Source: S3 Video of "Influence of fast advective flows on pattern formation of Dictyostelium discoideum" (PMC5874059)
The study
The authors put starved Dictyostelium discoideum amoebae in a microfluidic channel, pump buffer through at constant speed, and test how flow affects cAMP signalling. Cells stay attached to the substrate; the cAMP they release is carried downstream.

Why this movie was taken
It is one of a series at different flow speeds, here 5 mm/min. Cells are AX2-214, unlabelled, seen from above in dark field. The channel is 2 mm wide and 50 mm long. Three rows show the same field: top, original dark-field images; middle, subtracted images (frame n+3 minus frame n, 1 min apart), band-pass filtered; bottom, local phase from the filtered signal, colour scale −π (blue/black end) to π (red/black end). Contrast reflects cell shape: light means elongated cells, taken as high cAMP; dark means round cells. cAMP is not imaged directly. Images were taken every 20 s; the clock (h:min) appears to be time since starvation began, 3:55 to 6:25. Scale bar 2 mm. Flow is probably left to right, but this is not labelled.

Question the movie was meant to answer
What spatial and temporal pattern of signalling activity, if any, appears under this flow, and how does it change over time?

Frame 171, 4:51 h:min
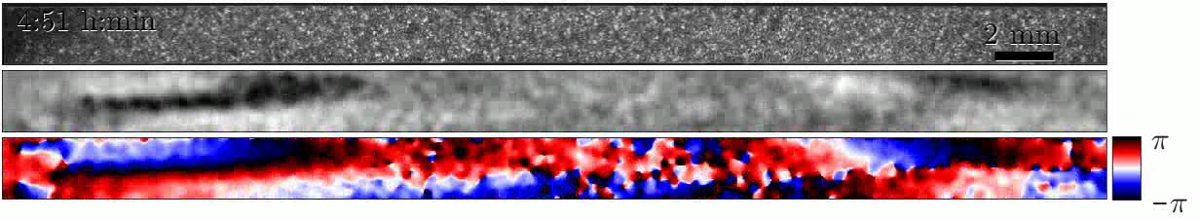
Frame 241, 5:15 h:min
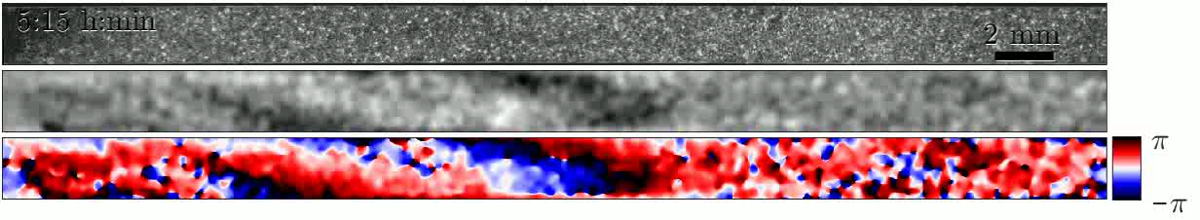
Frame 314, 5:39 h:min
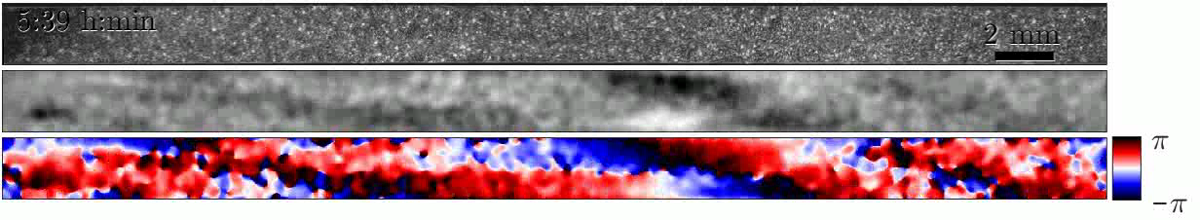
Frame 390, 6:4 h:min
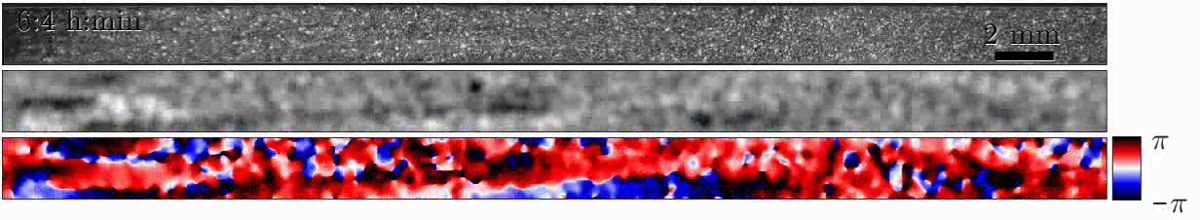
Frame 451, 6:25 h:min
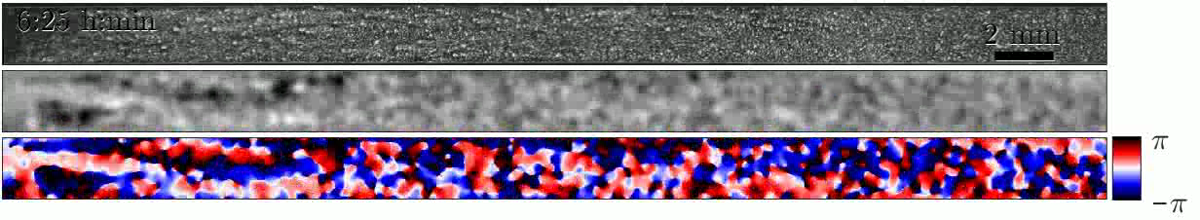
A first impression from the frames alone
Cells gather into lines parallel to the wavefronts, unlike classical streams. Seen: from about 5:42 to 6:04 many shape-change bands lie almost parallel to the walls. Short dense lines of cells then appear along the same axis and strengthen by 6:25, with no mounds. Established: in still buffer, streams run roughly perpendicular to wavefronts, because cells crawl toward the wave source. Inference: waves crossing the channel sideways should move cells toward the leading wall or draw streams across the channel, so lines along the wavefront do not fit ordinary wave-guided streaming, and my earlier sideways-gradient account is incomplete. Flow may give each clump a downstream cAMP wake that neighbours crawl into, so that wakes rather than waves set stream direction. Direct shear alignment is the main rival.

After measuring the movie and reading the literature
Amoebae gather into lines along the flow
In one flowing channel, starving slime-mould amoebae began at about six hours to form lines along the flow, parallel to their signal waves; the source paper already describes such lines at a faster flow, and what sets their direction was not tested here.

When Dictyostelium starves, cells relay cAMP waves, crawl toward their source and form streams. The first reader saw lines parallel to the wavefronts and proposed that wakes, not waves, set their direction. The tests that would decide this (cell tracks, a cAMP reporter, signalling-null cells at equal shear) cannot be run on these movies.

The lines are real, in one movie at 5 mm/min. Texture elongates along the flow in three of three regions: from 5:59 upstream (0.308 against 0.038±0.013), from 6:07 mid-channel (0.204 against 0.017±0.017), weakly downstream (0.109). Wave normals lie within 4 degrees of cross-channel in 16 of 16 upstream windows, so lines and fronts are parallel. Absence of mounds cannot be judged at 34 um per pixel.

The lines repeat in one of five other movies: S14, from 7:13. The others are weak negatives, because S1, S4 and S12 end earlier than that, and S15 is mixed.

For wakes: in S14 features drift upstream in 24 of 24 block-times from 6:53 to 8:33, though two methods disagree on the speed and there is also cross-channel drift at 7:13. In the present movie drift is not established: t 2.8 at 6:08, 1.7 at 6:16, while values of similar size occur where no lines form.

For sideways collection: in S15, one field whose flow direction I presume, cells move more across than along in 7 of 7 intervals and converge on a lengthwise row in 6 of 7. Short streams run partly across at 7:00, but orientation is variable and turns lengthwise later at coarse scale. Here, lines gain depleted flanks, and redistribution across the channel survives averaging over 2 mm, though wave bands and cell shape also alter brightness. Waves reverse sideways direction, so they need not drive all cells to one wall. A line fed from its sides would not conflict with wave guidance.

Shear is unlikely but not excluded: 0.0046 Pa, over 100-fold below published upstream migration, and constant long before lines appear. The no-flow movie cannot separate shear from advection.

The source paper already reports streams lining up with flow at 10 mm/min, with a stimulus reaching downstream of centres (Figs 15, 16). Figs 3 and 4 were not opened. What remains is an earlier onset at lower flow and the measured parallelism.

Conclusion: observation confirmed; cause undecided; claimed contradiction with wave guidance not shown.

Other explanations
(a) Wakes alone set direction and waves are irrelevant (reader), 12%. For: S14 drift. Against: S15 cross-flow motion, S3 depleted flanks. (b) Wave rectification: sideways push reverses while the downstream component stays one sign, 8%. For: vy reverses, vx positive until about 6:15. Against: fronts are nearly parallel to the wall, so the along-channel gradient is tiny. (c) Direct shear alignment or rheotaxis, 8%. Against: 0.0046 Pa versus about 0.6 Pa for upstream migration in PMC8415421; shear is constant but lines begin at 5:59. Not excluded: S4 lacks lines at 6:23, but S14 at the same flow forms them later, so S4 is no refutation; the no-flow movie cannot separate shear from advection; sensitivity may rise with development. (d) Imaging, compression or drift artefact, 2%. Against: stable 300-frame baseline, three regions, S14.

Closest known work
Nearest: PMC5874059 (opened): same outcome and same downstream-stimulus explanation at 10 mm/min, 8 h. Left as new: only the earlier onset at 5 mm/min (one movie) and the measured parallelism with wavefronts. It cites earlier water-flow work (Ref 35) with the same trailing streams, not read. PMC8415421 (passages): upstream migration at 6-12 dyn/cm2, over 100-fold higher shear; no aggregation lines in those passages. PMC3919814, PMC11592243 (search openings only): rheotaxis and shear-dependent motility. PMC6408547 (opening only): spontaneous cAMP centres.

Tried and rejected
Mean displacement in S3: zero, dominated by static pattern, though the method found a synthetic shift and S14 drift. Pooled drift in S3 (centroid -0.70 px per 4 min at 6:08): not upheld by blocks. Kymographs: uninformative. A check crashed, rerun as 37. S15 orientation: negative (across) at 4 of 4 scales at 7:00, but centre averages are variable (-0.071±0.057, -0.101±0.038) and the coarsest scale turns positive (along) at 6:26 and from 8:06. First version leaned on S4 as evidence against shear; withdrawn.

